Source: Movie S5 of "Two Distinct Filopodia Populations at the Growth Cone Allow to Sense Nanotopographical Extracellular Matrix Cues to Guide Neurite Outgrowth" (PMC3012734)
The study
The authors grow differentiated N1E-115 mouse neuroblastoma cells, a neuron-like line, on laminin-coated coverslips that are either flat ("plain") or carry parallel nanoscale ridges ("line"), and compare the shape and movements of the cells and their neurites.

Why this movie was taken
It is part of the high-resolution time-lapse imaging of filopodia. A cell on the line substrate expresses Lifeact-GFP, which labels F-actin; no drug treatment is mentioned. The signal is shown in inverted grey, so darker means more signal. The study's standard line pattern has ridges 350 nm wide and 350 nm high, separated by grooves five times as wide; the faint diagonal stripes in the background are probably this pattern. Single panel, widefield fluorescence. The printed clock is in minutes:seconds, from 00:00 to 71:30, about 30 s per frame (worked out from 144 frames). Scale bar 10 µm.

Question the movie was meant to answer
How do the neurites and filopodia of a cell on a ridged laminin surface behave over time, and how is F-actin distributed in them?

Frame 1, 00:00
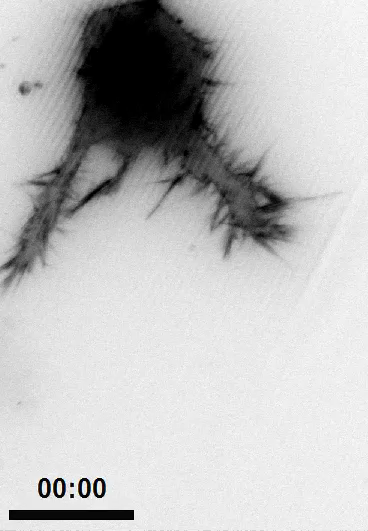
A differentiated N1E-115 cell is exploring laminin-coated ridges with two short, thick neurites, each bristling with filopodia. Filopodia are bundles of parallel actin filaments that polymerise at their tips, while retrograde flow and disassembly draw them back. In other neurons, integrins in filopodia bind laminin and couple this flow to the substrate, so a filopodium that holds can pull on its neurite, and microtubules can then advance and consolidate the path. The experiment asks whether ridges bias which filopodia persist, and so which neurites survive.

The cell is already polarised into processes. One neurite runs roughly parallel to the faint stripes, probably the ridges, and ends in a narrow, tapered tip; the other crosses them and ends in a broader, splayed tip. Lifeact is dense in the spikes at that second tip, consistent with bundled F-actin, and one thin filopodium reaches about 5 µm beyond it. Filopodia also line both shafts, so protrusion is not confined to the growth cones. A slender, actin-rich process between the neurites lies closer to the ridge direction. The soma's very dark signal partly reflects its thickness in widefield. The substrate ahead of the crossing neurite is still empty, and one frame cannot show which protrusions are stable.

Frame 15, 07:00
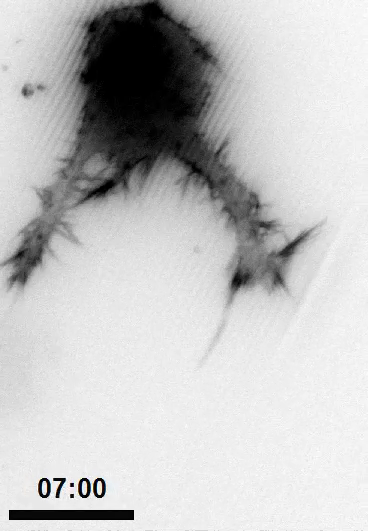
The crossing neurite is steering its protrusion toward the ridge axis. An actin-rich lobe pushed out on that side by 01:00, and by 02:30 it carried a thick bundle that lengthened by roughly 6 µm up to 07:00, about 1.3 µm/min, becoming a long filopodium nearly parallel to the ridges. Net polymerisation at its tip must be outpacing retrograde flow. The distal neurite bends the same way and moves about 3 µm forward, perhaps because the filopodium's adhesions hold and bear traction.

Other protrusions are shorter-lived: the original thin filopodium across the ridges is gone by 02:30, and one from the soma's flank grows until about 04:30, then withdraws. A ruffle-like veil briefly fills the cone by 04:00. On the outer side a thick bundle first probes straight across the ridges, then between 06:00 and 07:00 pivots backward by about 45°, coming to lie some 25° from the ridge axis but pointing away from the direction of growth. Bundled F-actin thus sweeps sideways as well as lengthening, so bundling alone does not guarantee stable alignment. This fits selective stabilisation along ridges, though one filopodium cannot establish it.

The ridge-parallel neurite keeps its tip nearly in place. The process between the neurites bridges soma and shaft from the first minutes and has now branched.

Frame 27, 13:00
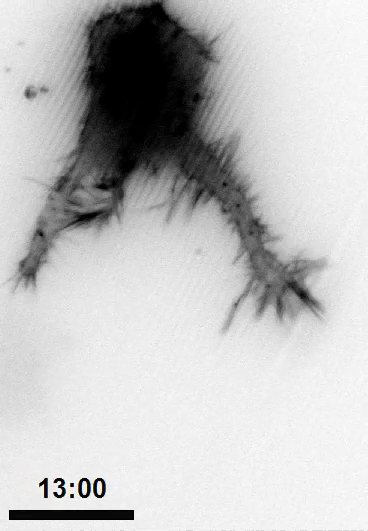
The crossing neurite's growth cone reopens across the ridges while a shorter protrusion stays aligned with them. The long ridge-parallel filopodium faded from 07:30, and by 09:00 its tip had drawn back about 3 µm, probably because its adhesions slipped or tip polymerisation fell below retrograde flow. Its base then refilled with F-actin, leaving a shorter, denser filopodium close to the ridge axis that is still present at 13:00. Thick bundles beside it also extended along the ridges up to 11:00, while the outer bundle that had pivoted backward thinned to a strand. Around 11:00 a veil, probably branched actin, spread on the cone's outer side, and by 12:00 a dense bundle had formed there. The cone now fans forward, its leading edge about 3 µm further out.

Alignment is clearer along the shaft: near the soma, an F-actin-dense patch at 11:00 gave way to several filopodia nearly parallel to the ridges, suggesting that ridges guide individual filopodia without dictating the neurite's course. Small actin puncta also appear along the shaft; their identity is unclear.

The ridge-parallel neurite barely advances, and its tip narrows and loses F-actin. The bridge to the soma persists as a remodelling web of strands.

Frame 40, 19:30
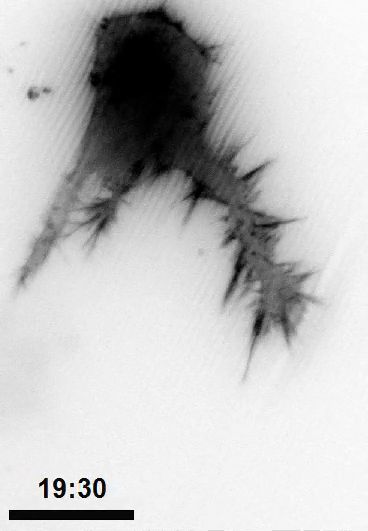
The crossing neurite again shifts its strongest protrusion toward the ridge axis, so its growth cone seems to alternate between directions rather than commit to one. The dense outer bundle thins and its spikes shorten, while a new F-actin bundle gathers on the ridge-facing side by 15:00, thickens through 17:30, then lengthens about 2 µm by 18:30, ending within roughly 20° of the ridges. The earlier ridge-parallel filopodium fades meanwhile: the direction is reused, although the individual filopodium is not kept. The cone body shifts only slightly that way, so any traction has yet to steer the neurite much.

The shaft replaces short stubs with longer, denser spikes. One lies near the ridge axis, but another clearly crosses it, so alignment is a bias at most.

The ridge-parallel neurite loses its tip filopodia yet holds its length, perhaps through adhesion and microtubules, which are unlabelled here. The bridge thins to a few strands as the soma's process fans into separate spikes.

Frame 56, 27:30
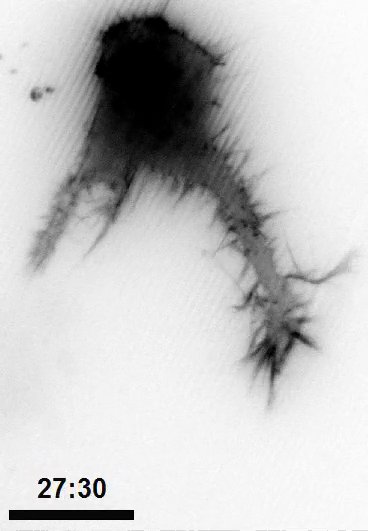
The crossing neurite now advances after minutes of changing direction, and its course bends partway toward the ridge axis. F-actin first gathers on the cone's outer side, pointing across the ridges at 22:00 as the earlier ridge-parallel filopodium fades. By 23:30 it is concentrated at the tip, and the front then moves forward about 3 µm while the shaft behind narrows. Concentrated polymerisation and adhesion probably drive the advance, which continues without that filopodium.

Protrusions of both orientations now last for minutes behind the cone. On the inner shaft, an F-actin-dense spike that starts within about 10° of the ridge axis keeps its site until roughly 27:00, although it swings and thins. On the outer side a spike crosses the ridges, reaches about 6 µm and forms a forked, splayed end by 26:00. Its later curve suggests low tension with a tip perhaps anchored; it could become a branch or withdraw. Persistence is therefore not confined to aligned protrusions.

Between the neurites, the fan resolves into one dominant ridge-parallel spike, probably through bundle merging or selective loss. The ridge-parallel neurite no longer holds its length: its blunted tip retracts by nearly 2 µm, so alignment alone does not sustain growth.

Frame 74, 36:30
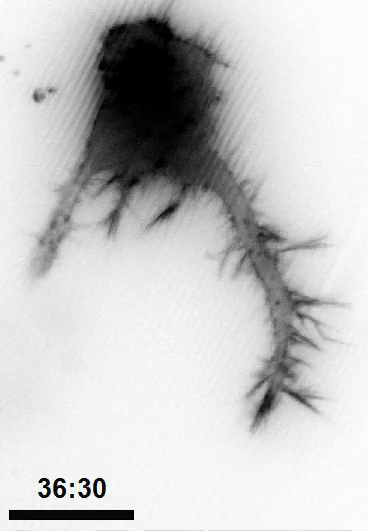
The crossing neurite brings its growth-cone core forward, then reopens the cone with its strongest bundle on the ridge axis. By 30:30 the core has moved up about 1.5 µm as F-actin condenses at the tip, but it is catching up with filopodia whose tips barely advance. Around 32:00 this dense focus bears short spikes in several directions; by 33:30 it has opened into two prongs, and by 36:30 the ridge-facing one is thick and nearly parallel to the ridges. The other still points across them, so the cone probably keeps sampling both directions. The shaft behind curves toward the ridge axis.

A separate F-actin-dense, spiky patch appears to shift along the outer shaft from 30:30, covering about 4 µm in 1.5 minutes. It resembles the actin waves that travel down hippocampal neurites at 2-3 µm/min [PMC5741660], although successive local assembly could look similar. It stops behind the cone and turns into a single spike across the ridges by 32:00, so it does not feed this advance directly.

The forked outer spike straightens by 29:00, perhaps under tension, then fades by about 31:00 without becoming a branch. Further filopodia up to about 5 µm long line the shaft's outer side, many crossing the ridges, while its distal inner side is nearly bare.

Between the neurites, the dominant spike shortens and a second actin-rich spike grows beside it, at first nearly along the ridges. The ridge-parallel neurite briefly regrows tip filopodia and stops retracting, without advancing.

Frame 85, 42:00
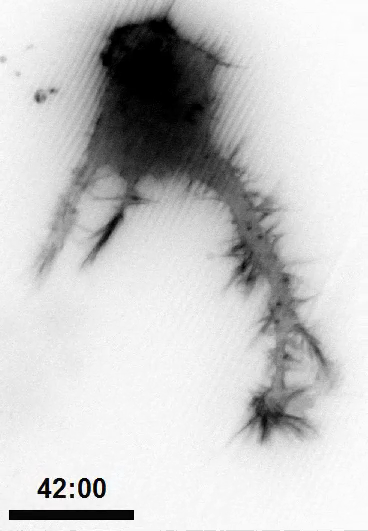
The crossing neurite mostly redistributes F-actin along its shaft while its growth cone sweeps sideways. Its ridge-aligned bundle swings about 25° away from the ridges by 38:30 and nearly 60° by 39:30, then comes partly back as the cone opens into a fan; by 42:00 the cone is star-shaped, with an outer veil that probably contains branched actin, and its front has begun to move, by about 1 µm. A thick bundle can thus leave the ridge axis within a few minutes, and ridge alignment has again failed to commit the cone.

A second F-actin-dense wedge appears on the outer shaft by 38:30 and shifts about 2.5 µm toward the tip by 40:00, under 2 µm/min. Like the earlier patch, it fits either a travelling actin wave or successive local assembly. By 41:00 it has become a long spike crossing the ridges, with a faint veil beside it by 42:00, perhaps an incipient branch.

Between the neurites, the second spike disappears while the older one thickens and extends roughly 3 µm, close to the ridge axis. The ridge-parallel neurite holds its length but its tip thins.

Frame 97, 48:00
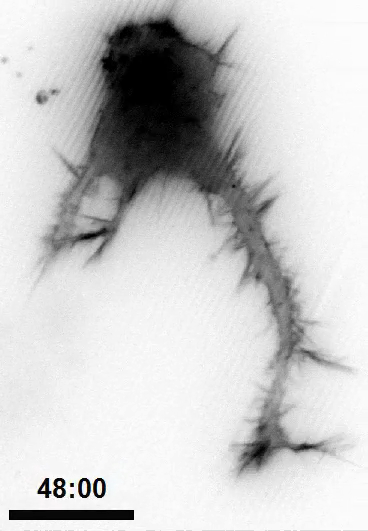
The crossing neurite advances while its growth cone is a broad fan, then pauses as F-actin splits between two directions. The cone's core moves almost 2 µm by 44:00, while a veil and many bundles still spread across the cone, and less than 1 µm more by 46:00. Meanwhile the fan collapses toward the outer side: by 45:00 a thick bundle crosses the ridges, reaching roughly 7 µm by 46:00. It then kinks and its end splays, perhaps because the tip holds while its base is pulled. By 47:00 a dense ridge-facing bundle has built up opposite, but the core no longer moves, so neither prong has yet carried the neurite further. A broad, many-pointed cone is compatible with fast advance here.

The wave-like wedge has not made a branch: its veil disappears by 44:00, and its spike buckles abruptly by 44:30 and crumples into loops, probably from lost tip adhesion or tension. A shorter crossing spike replaces it, so this site remains actin-rich and protrusive.

Between the neurites, the ridge-aligned spike shortens and F-actin rebuilds into a bundle reaching across to the ridge-parallel neurite, beside a smaller aligned spike. That neurite's shaft sprouts a crossing filopodium, and its tip extends a thin protrusion by over 1 µm up to 46:00, then loses most of it by 48:00.

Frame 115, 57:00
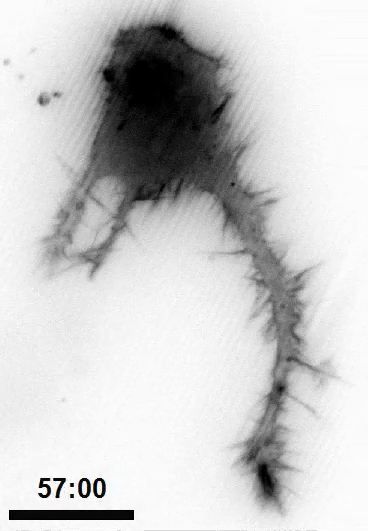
The crossing neurite's growth cone advances again, this time as a zone of F-actin seems to reach it from the shaft. The outer prong withdraws by 51:00, and the dense ridge-facing bundle fans out and reorients without moving the cone's core much. Meanwhile actin-rich, spiky stretches appear progressively further along the shaft from 51:00 to 55:30, at roughly 2 µm/min. This strengthens the actin-wave reading, although successive local assembly remains possible. The core then moves about 2 µm from 54:00, and by 57:00 its two prongs have given way to one dense focus pointing well away from the ridge axis, so alignment again fails to set the course.

The old wedge site never branches: its crossing spikes fade by 54:00, and new ones form further along.

Between the neurites, the soma's process lengthens about 3 µm close to the ridge axis while its sideways probe vanishes. The ridge-parallel neurite's thin tip shortens, and ridge-aligned F-actin streaks appear along the soma margin.

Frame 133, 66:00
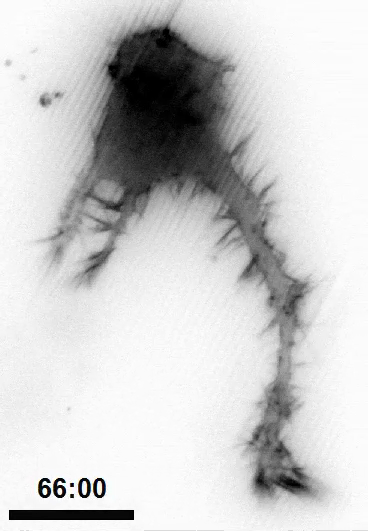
The crossing neurite repeatedly reorganises its growth cone without lasting advance. Its dense focus splits by 58:30; the inner prong then swings across the ridges by 60:00 and thins to a long filopodium, while a veil and thick bundles form on the outer side by 63:00.

An F-actin-rich, spiky zone stays in place on the distal shaft until about 60:30, then appears to shift roughly 4 µm in 1.5 minutes, a speed like the earlier zones, reaching the back of the cone by 62:30. The cone does not lengthen at once: its core sits almost 2 µm behind its 58:30 position at 63:00. By 64:30 another dense stretch has joined it at the neck and the cone has extended about 2 µm, but it has pulled back again by 66:00. In hippocampal neurons the growth cone also draws back as an actin wave nears, then advances after they merge, without net growth [PMC5741660]; the sequence here is similar but seen once. Adhesion may be limiting. A new actin-dense patch follows behind. The proximal shaft straightens to an actin-rich bend, with a thin stretch beyond it, suggesting tension against a local anchor.

Between the neurites, the soma's process shortens, extends about 3.5 µm by 64:30, then shortens with a splayed tip. Its neighbouring web resolves into fewer, thicker strands. The soma-margin streaks disappear, so they were transient. The ridge-parallel neurite stays thin-tipped and does not advance.

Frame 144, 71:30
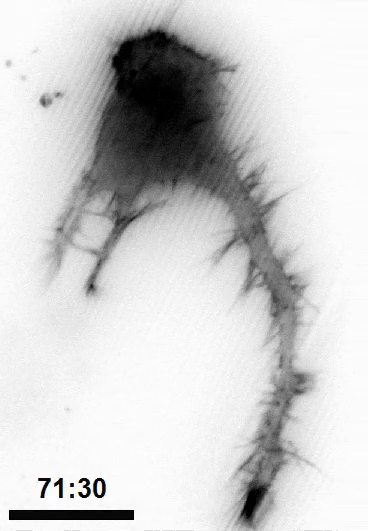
The crossing neurite's growth cone resolves its split and ends with F-actin concentrated near the ridge axis. From 66:00 the inner prong lengthens by at least 3 µm, its tip reaching the edge of view at 67:30, while from 67:00 the outer prong thins and withdraws. The inner bundle then swings past the ridge direction by about 15° at 69:00-69:30 and again at 70:30, and lies within about 10° of it at 71:30. The cone's core follows and the distal shaft curves the same way, to within about 15° of the ridges. This is partial steering, though earlier alignments reversed.

The actin-rich patch behind the cone shifts forward, raises inner spikes by 68:00 and seems to join the cone by 70:30. Most of the visible extension came before that, but the tip is cut off by the edge of view, so whether the patch's arrival drove further growth cannot be judged. A crossing filopodium persists behind the cone, and a new veil-like lateral patch appears further back.

The proximal bend is still sharp at 69:00, with the thin stretch beyond it, and opens only partly in the last minutes, so its presumed anchor probably holds for most of this time. The soma's process extends almost 3 µm by 67:00, then shortens to a thin, knob-tipped strand; its web loses strands. The ridge-parallel neurite remains stalled.

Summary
This N1E-115 cell grows by continuous F-actin turnover in its growth cones and filopodia. Net polymerisation extends filopodia and veils; retrograde flow and lost adhesion probably withdraw most of them within minutes. The crossing neurite lengthens from roughly 10 to 30 µm. At 00:00 it runs steeply across the ridges. Its growth cone then alternates between ridge-aligned bundles (07:00, 19:30, 36:30) and outward ones (12:00, 22:00, 45:00), and thick bundles also pivot sideways by 45-60° within a minute or two (06:00-07:00, 38:00-39:30). It advances in bursts (00:00-11:00, 23:30-33:00, 41:00-44:00 and 51:00-58:30), with stalls or pull-back between them and after 58:30. Despite reversals its path curves, and by 71:30 the distal shaft lies within about 15° of the ridge axis. The ridge-parallel neurite loses F-actin, retracts by nearly 2 µm between 19:30 and 27:30, and then stalls apart from a brief thin extension around 46:00. Between the neurites, the soma's process repeatedly extends and shortens near the ridge axis while its web of strands remodels. Integrin-mediated traction and microtubule consolidation probably underlie lasting growth, but neither is labelled.

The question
The movie answers partly. It clearly shows F-actin distribution: Lifeact is dense in filopodial bundles and growth-cone foci, and weaker along the shaft apart from spiky patches (31:30, 53:00, 71:30). It also shows that filopodia form in many directions, including across ridges, and mostly turn over. Thick bundles often recur near the ridge axis (07:00, 19:30, 36:30, 71:30), and the crossing neurite gradually bends that way, which fits a ridge bias. However, aligned and crossing spikes alike can last 8-9 minutes (18:00-27:00 and 23:00-31:00), bundles leave the ridge axis quickly, and the already aligned neurite does not grow. In the study's companion movies, growth cones already aligned with ridges advance with a dense actin tip, so the stall here is not a general effect of alignment. With one cell, no plain control in this movie and no systematic lifetime measurements, selective stabilisation remains unproven.

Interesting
First, F-actin-rich, spiky zones appear to travel along the crossing shaft (30:30-32:00, 38:30-40:00, 51:00-55:30, 60:30-62:30) at roughly 2-3 µm/min, the speed of actin waves in hippocampal neurites [PMC5741660]. Successive local assembly remains possible. Two stop behind the cone and become crossing spikes; one reaches the cone during an advance; one arrives when the cone is pulled back, before a brief extension. They are therefore not a consistent driver, in line with hippocampal neurons, where waves do not boost net outgrowth [PMC5741660]. Photoactivated actin and Arp2/3 or myosin II inhibition would test this.

Second, the crossing neurite grows while the aligned one loses F-actin and stalls (00:00 versus 36:30 and 71:30). General fading of the signal is unlikely to explain this, because the crossing neurite stays as strongly labelled. The neurites may compete for shared components, or the stalled one may simply lack adhesion; competition is a guess. Severing one neurite by laser, or imaging tubulin and adhesion markers in both, could separate these.

Third, some crossing filopodia splay, kink or loop (26:00, 44:30-46:30), suggesting that the tip holds while the base moves, or that tension is lost. Confidence is low from shape alone. Tip-adhesion markers, such as vinculin, with laser cutting to measure recoil would test this.

